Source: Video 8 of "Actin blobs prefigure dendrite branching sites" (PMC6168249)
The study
The authors image F-actin in the dendrites of class IV dendritic arborization (da) sensory neurons in living, intact Drosophila larvae. They ask how F-actin distribution and behaviour relate to changes in dendrite shape, and which actin regulators are involved.

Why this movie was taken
It is one of several close-up recordings of dendrites in otherwise normal neurons, with no mutant or knockdown. LifeAct (green), driven by ppk-GAL4, reports F-actin; ppk-CD4-tdTomato (magenta) labels the dendrites of the same neurons. Magenta is hard to see in the first frame. Larvae are early third instar (about 72 h after egg laying), mounted alive under a coverslip and imaged by confocal microscopy. There is a single panel. The printed clock runs from 0.00 to 11.34 min; whether the digits after the point are seconds or decimals is not stated. The exact frame interval is not given for this movie. A scale bar is drawn, but its length is not given.

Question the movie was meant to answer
How does the F-actin signal in the dendrites change over time, and does it bear any relation in place or time to changes in dendrite shape?

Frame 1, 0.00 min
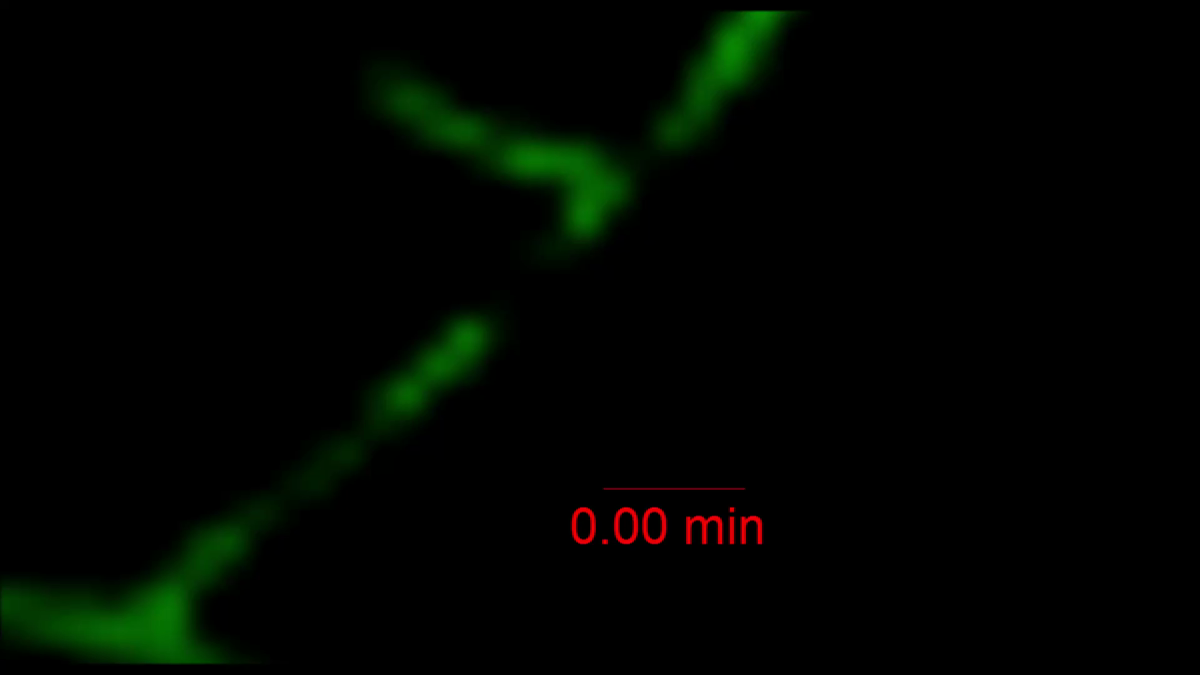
Class IV da neurons are nociceptors that spread a highly branched, nearly two-dimensional dendritic arbor beneath the larval epidermis. At this stage the arbor is still growing with the body, and its fine terminal branches extend, retract and sprout anew. Microtubules support the main branches, while actin filaments, continually nucleated, severed and disassembled, are thought to supply much of the force and plasticity for new and terminal branches. LifeAct binds F-actin reversibly, so its local brightness reports roughly how much filament is present, though it also follows branch thickness and focus.

Here F-actin is distributed unevenly along one neuron's dendrites. It fills a thicker branch and its junction with a thinner dendrite, fades along that dendrite, then concentrates in a discrete mid-shaft stretch with a sharp far end. Beyond a nearly dark gap it is rich again at a second branch point and along the side branch there, whose signal fades toward its apparent tip. The dark gaps are probably F-actin-poor shaft rather than breaks, but the CD4-tdTomato membrane label is too faint here to confirm this.

One frame cannot show whether the mid-shaft accumulation is stable, moving or turning over. The test is whether such accumulations change, and whether branches form or change shape where and when they do.

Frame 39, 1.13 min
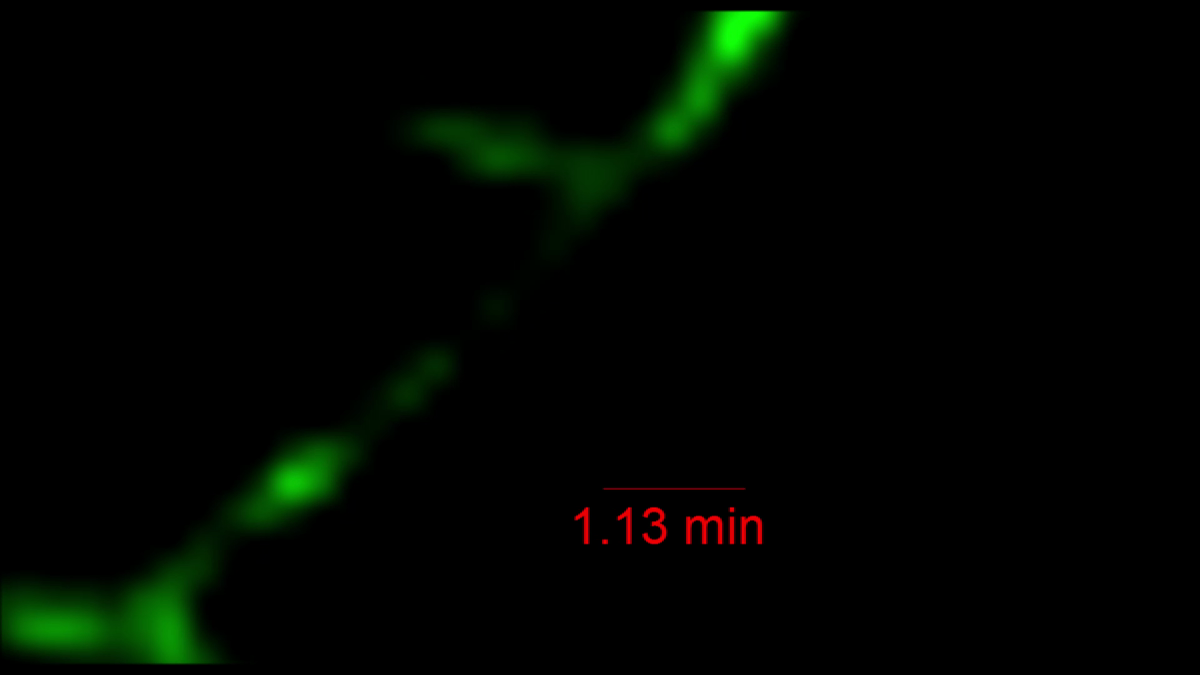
F-actin is being rebuilt locally within a minute, while the shaft it occupies stays put. The original mid-shaft accumulation fades, mostly gone by 1.13 min, as a compact new one appears in the previously dim stretch nearer the thick-branch junction by 0.38 min. The new one then holds its position and brightens to about 0.75 min. By 0.38 min it has gained roughly three times what the mid-shaft has lost, so one mass sliding cannot explain it: assembly there, or supply from elsewhere, must contribute. The sampling of about 23 s (the clock must read decimal minutes) could miss fast transport. Weak signal now bridges much of the former gaps, supporting a continuous, F-actin-poor shaft.

F-actin also nearly doubles in the shaft beyond the second branch point, while it declines at the branch point itself, after briefly concentrating near the side branch's base. That branch's visible tip draws in slightly and swings toward the shaft, perhaps a small retraction, though actin loss at the tip or tilting out of focus could look similar. No new branch has emerged at the new accumulation.

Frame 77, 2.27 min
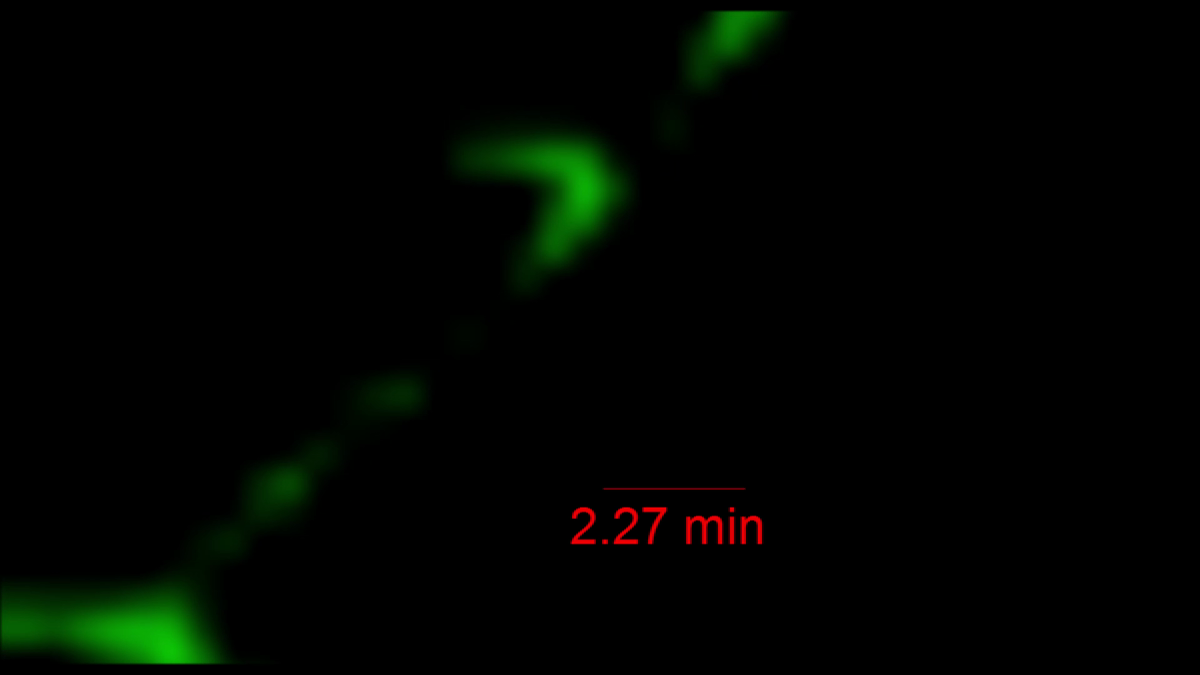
F-actin now builds up at the second branch point and then spreads into the shaft, reversing the earlier decline there. By 1.51 min filament is rich in the side branch's inner half and at its base. By 1.89 min it peaks at the branch point, and by 2.27 min it reaches down the shaft toward the thick branch as the peak dims. This order suggests redistribution or a travelling zone of assembly, but LifeAct alone cannot separate filament transport from assembly ahead and disassembly behind. The shaft beyond the branch point loses F-actin meanwhile, so a general focus change is unlikely.

The side branch's outer end first becomes a faint, isolated patch, then disappears, and the shorter visible branch holds from 1.89 min. This strengthens the case for retraction, though an actin-emptied tip could remain.

The earlier compact accumulation proves transient: it elongates toward the thick-branch junction, then weakens without a branch emerging, while that junction ends brighter.

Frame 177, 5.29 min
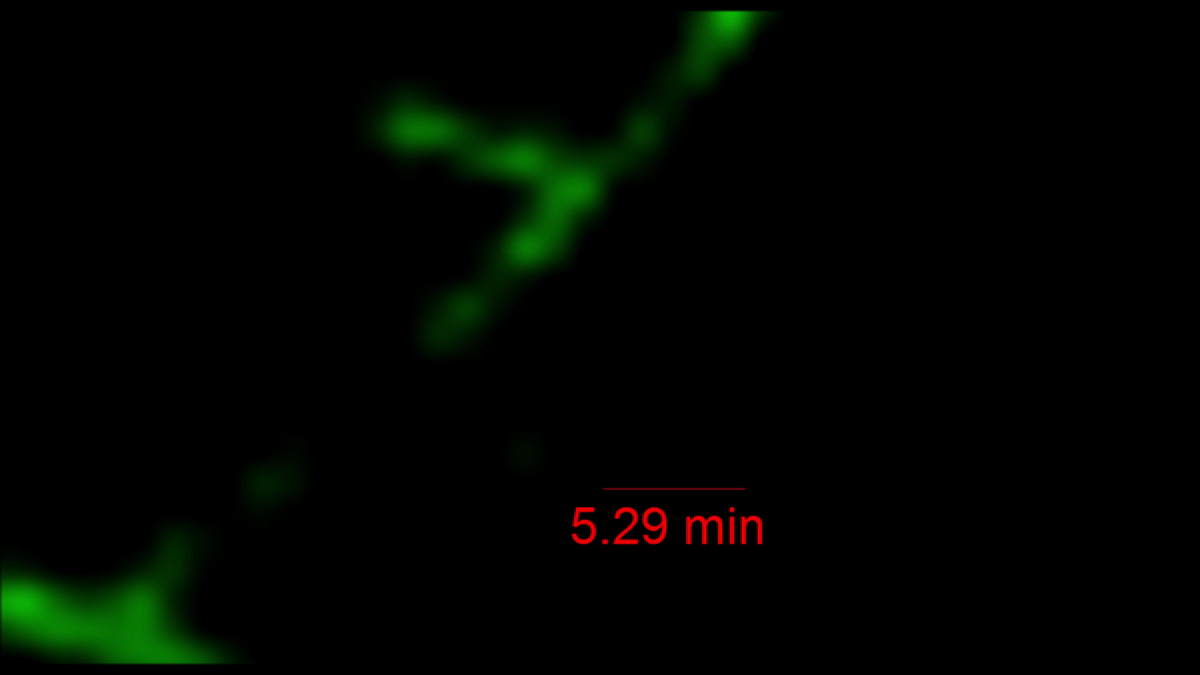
The side branch's F-actin first drains and then refills it, and the visible branch lengthens after a local F-actin build-up at its base. By 2.64 min its filament-marked end has drawn in further, while F-actin spreads from the branch point down the shaft toward the thick branch; with LifeAct alone this may be emptying rather than shortening. At 3.77 min filament concentrates at the branch point, with faint signal already reaching farther out. It fills the side branch's inner part by 4.15 min, then extends outward to a rich tip by 5.29 min.

This order fits a zone of polymerization entering the branch and helping to push out its tip. Because CD4-tdTomato is not visible, actin refilling an emptied, unretracted branch remains possible, though the angle away from the shaft also changes.

The mid-shaft site nearer the thick-branch junction flares again at 2.64 min and fades without branching, so actin accumulation alone is not enough. F-actin beyond the branch point vanishes, then returns.

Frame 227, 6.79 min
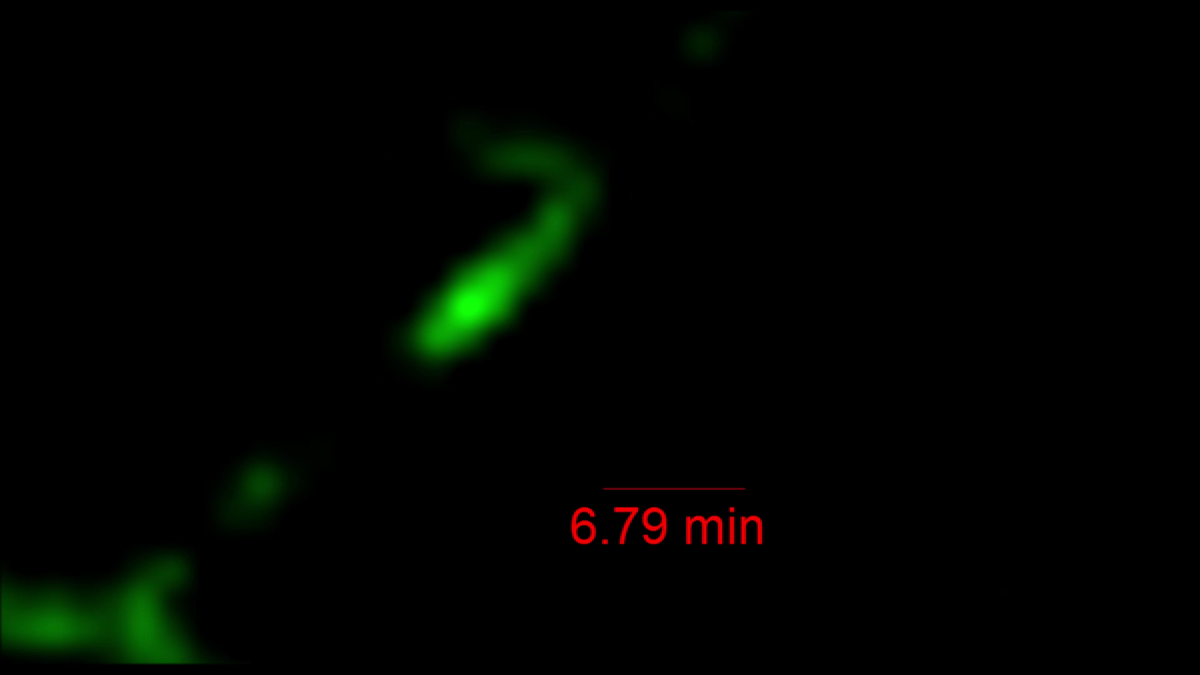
The side branch reverses again: its F-actin drains, its visible length shrinks, and filament builds up in the parent shaft. The extended tip holds at 5.66 min. By 6.04 min the branch has lost over a third of its LifeAct signal and about a fifth of its visible length, and by 6.79 min only a faint, thin end remains. Filament falls faster than length, which fits its loss removing support for the outgrowth, although without visible CD4-tdTomato an actin-emptied tip could persist.

Between the second branch point and the gap, two shaft patches enrich and join by 6.42 min. The peak then shifts toward the thick branch and intensifies sharply, as its trailing side draws up behind a leading edge that barely advances. LifeAct summed over the side branch and this shaft rises by only about a fifth from 5.66 to 6.79 min. F-actin leaving the branch could therefore supply much of the shaft pool, which then shifts and compacts, although matched disassembly and assembly would look the same. F-actin beyond the branch point fades almost completely, so the brightening is local.

The site nearer the thick-branch junction flares at 6.04 min and weakens, again unbranched. No branch has emerged from the new accumulation either.

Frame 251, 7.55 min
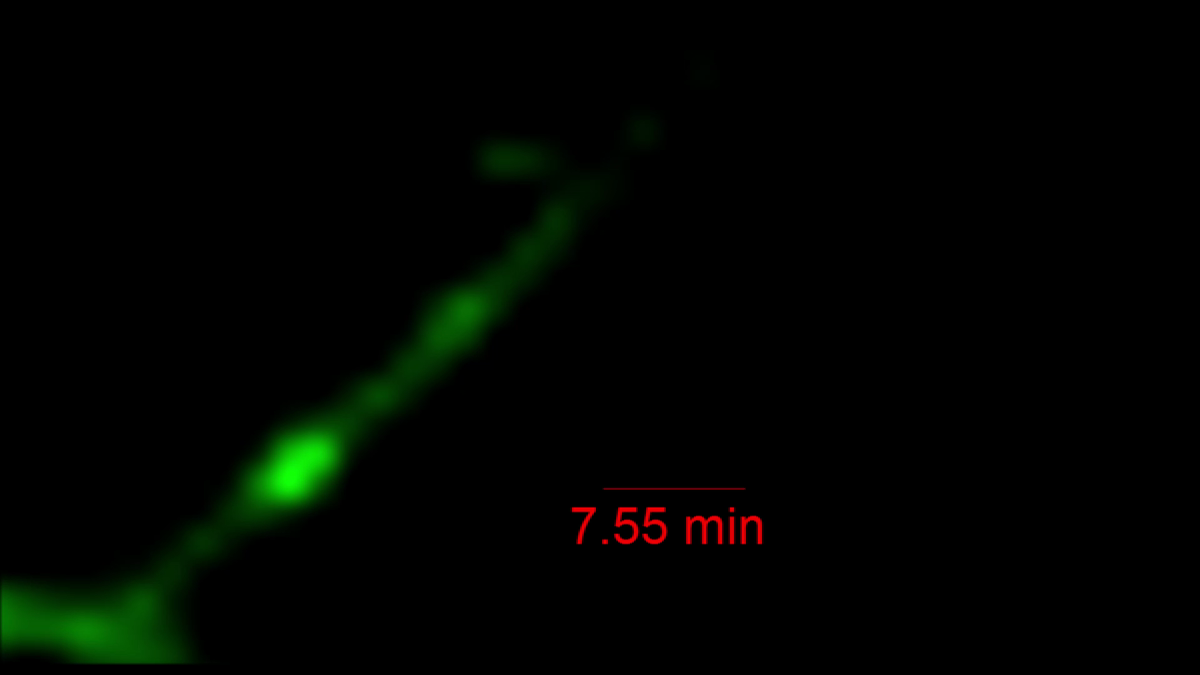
F-actin shifts its main concentration across the former gap toward the thick branch, and its passage shows that the shaft there is continuous. At 7.17 min the old accumulation still dominates, its peak slightly farther along, while the site nearer the thick-branch junction enriches modestly and a faint patch appears between them. By 7.55 min the old stretch has lost over a third of its filament and its peak has halved. A compact peak now sits just on the gap side of the earlier junction-side site, with thin filament signal connecting it in both directions.

Losses from the old stretch, branch point and side branch could supply about two thirds of the new gain. This continues the shift toward the thick branch seen since 6.42 min, so rapid transfer of F-actin plus some local assembly fits best. Related work describes pre-assembled F-actin blobs moving both ways in these dendrites (PMC12516318), but growth of the junction-side pool as the other disassembles is not excluded.

The side branch loses its faint outer end by 7.17 min, then its base empties while the inner segment stays in place. Because that segment must still be attached, LifeAct can miss intact branch, so visible shortening may overstate retraction. No branch emerges at the new peak.

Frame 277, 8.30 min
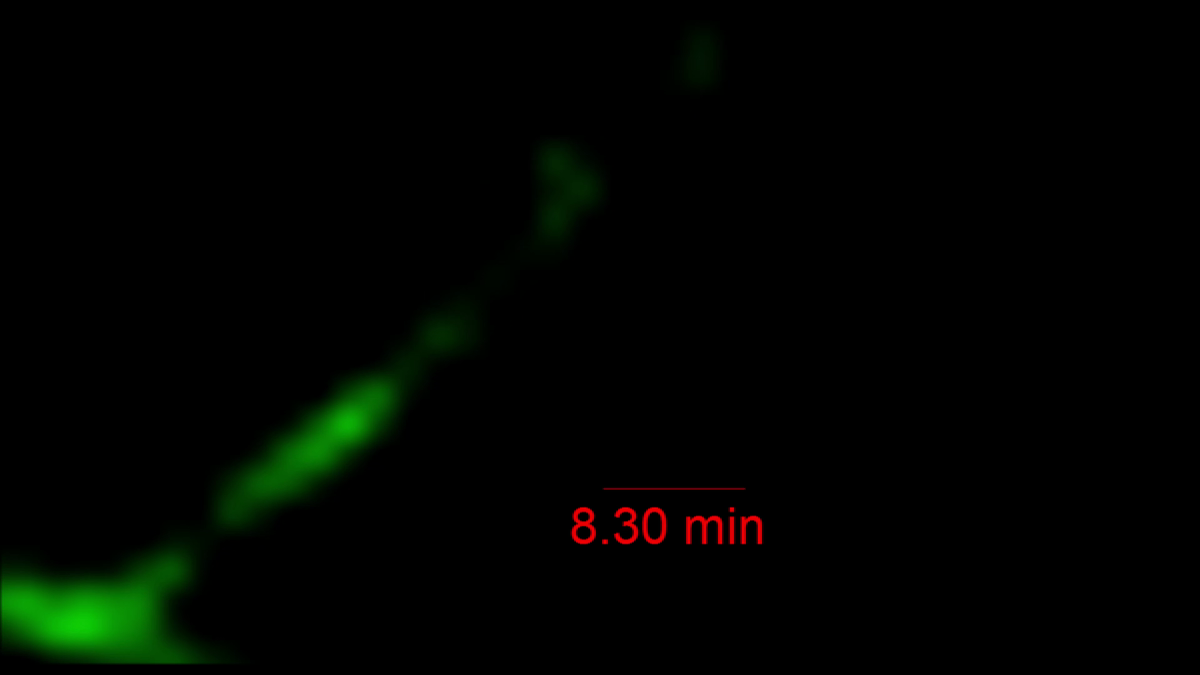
The compact F-actin accumulation disperses, and its peak reverses direction. By 7.92 min it has dimmed and elongated both ways along the shaft. By 8.30 min it is a uniform rod whose brightest point lies farther from the thick branch, while the patch beyond it drains further. Spreading and dimming in place fit partial disassembly with reassembly alongside, or filaments dispersing from the dense core, so any travelling zone has no fixed direction.

A small patch appears near the thick-branch junction at 7.92 min and adjoins the junction pool by 8.30 min. That pool brightens as the shaft link thins, perhaps using released actin.

F-actin briefly refills the side branch's base and the second branch point at 7.92 min, reconnecting the isolated segment and supporting its attachment. This time no outgrowth follows: the faint outer end is lost, leaving a dim stub. Branch-point enrichment therefore does not guarantee extension, although LifeAct alone cannot tell retraction from emptying. The rod produces no branch.

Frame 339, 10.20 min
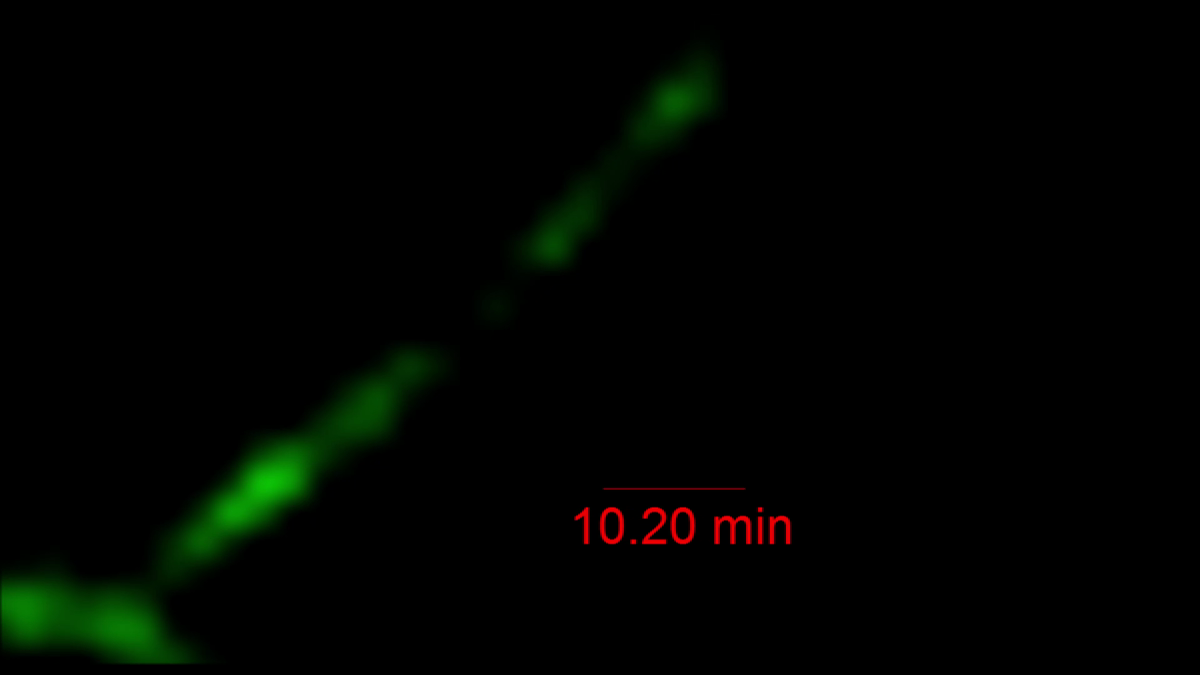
The side branch is now lost from view while F-actin moves into the shaft beyond it. Its dim stub is gone by 8.68 min and does not return, even though filament fills the second branch point as a straight rod. An intact, emptied branch might have refilled from so rich a base, so its persistent absence strengthens the case for full retraction, although without CD4-tdTomato this remains an inference. Filament then links the branch point with the distal shaft, forming a nearly continuous rod by 9.82 min and a bright distal patch by 10.20 min.

Nearer the thick branch, the previous rod condenses by 8.68 min into a compact peak, back at the site reached at 7.55 min, then lengthens toward the junction by 10.20 min. Its peak creeps only slightly that way, so the pool that moved so far earlier has now stalled. Stalling does not show whether the same filaments stay or are replaced, although changes in extent imply some local rearrangement or turnover. Its dip at 9.44 min coincides with dimming of the thick branch, so focus may contribute. No branch emerges there.

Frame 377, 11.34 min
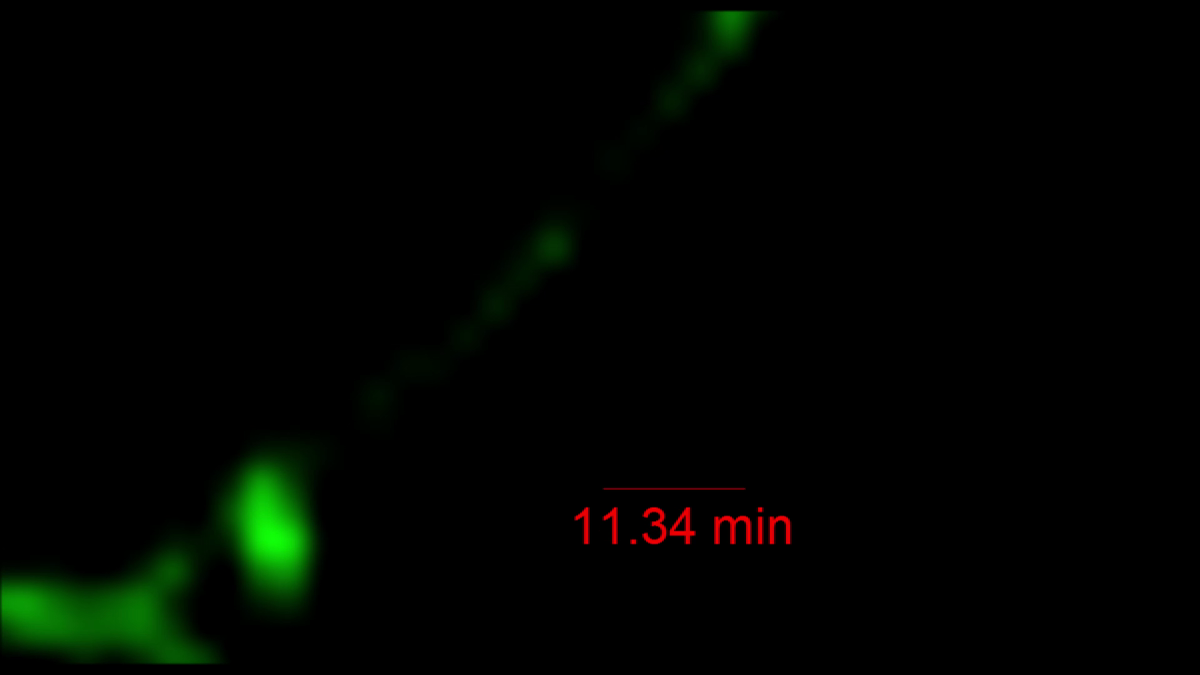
A new side branch now appears to start at the F-actin accumulation that reached the stretch near the thick-branch junction at about 7.55 min and has persisted there, with spreading and condensing, since. Filament first condenses into a compact core within the shaft by 10.58 min. The core then rounds and bulges to one side by 10.96 min, and by 11.34 min it is a stout projection angled away from the shaft. The core forms before the bulge and at nearly the same place, and LifeAct over the site and projection rises by about 40% from 10.58 to 11.34 min. This fits local polymerization, probably with severing that supplies new ends and subunits, pushing the membrane outward; in related neurons LifeAct roughly doubles in the minute before outgrowth (PMC12516318).

Shaft filament on both sides thins as the projection brightens, so actin may be drawn into it, and a general focus change is unlikely to explain it. Earlier flares nearby faded without branching, so persistence and compaction may matter more than enrichment alone.

Without visible CD4-tdTomato, the membrane protrusion is inferred, and the movie ends before showing whether it survives. Farther along the shaft, filament remains sparse and patchy, and the lost side branch does not return.

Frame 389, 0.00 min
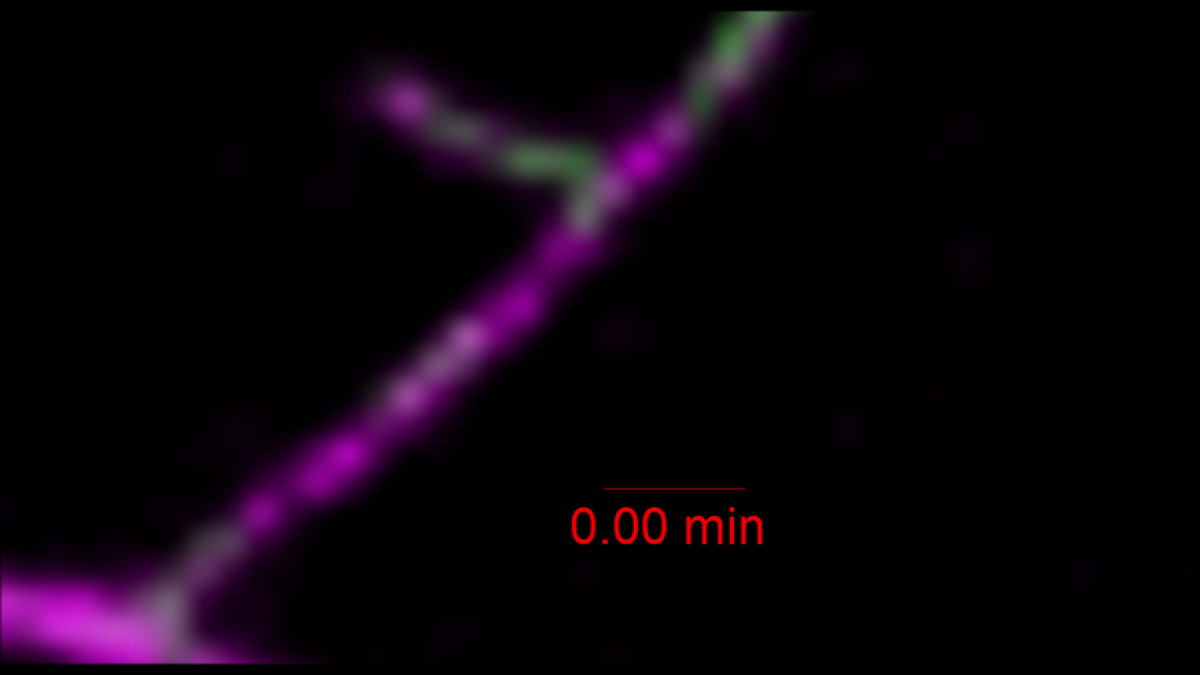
The recording has returned to its start, now with CD4-tdTomato visible, so nothing here follows from 11.34 min. The membrane label shows one unbroken dendrite from the thick branch past the second branch point, confirming that the dark gaps were F-actin-poor shaft. F-actin therefore occupies discrete stretches of a continuous process: the junction with the thick branch, the mid-shaft, the second branch point and the side branch. The thick branch is rich in membrane label but comparatively poor in F-actin, so its LifeAct signal, which I first described as filling it, probably owes much to its volume.

The side branch is a real membrane protrusion, and its tip carries membrane label with little F-actin. LifeAct can thus understate its length, and the retractions and regrowth I inferred need checking against membrane.

Near the thick-branch junction, the site of the late projection is plain, F-actin-poor shaft with no side branch. Any membrane protrusion there later would be new.

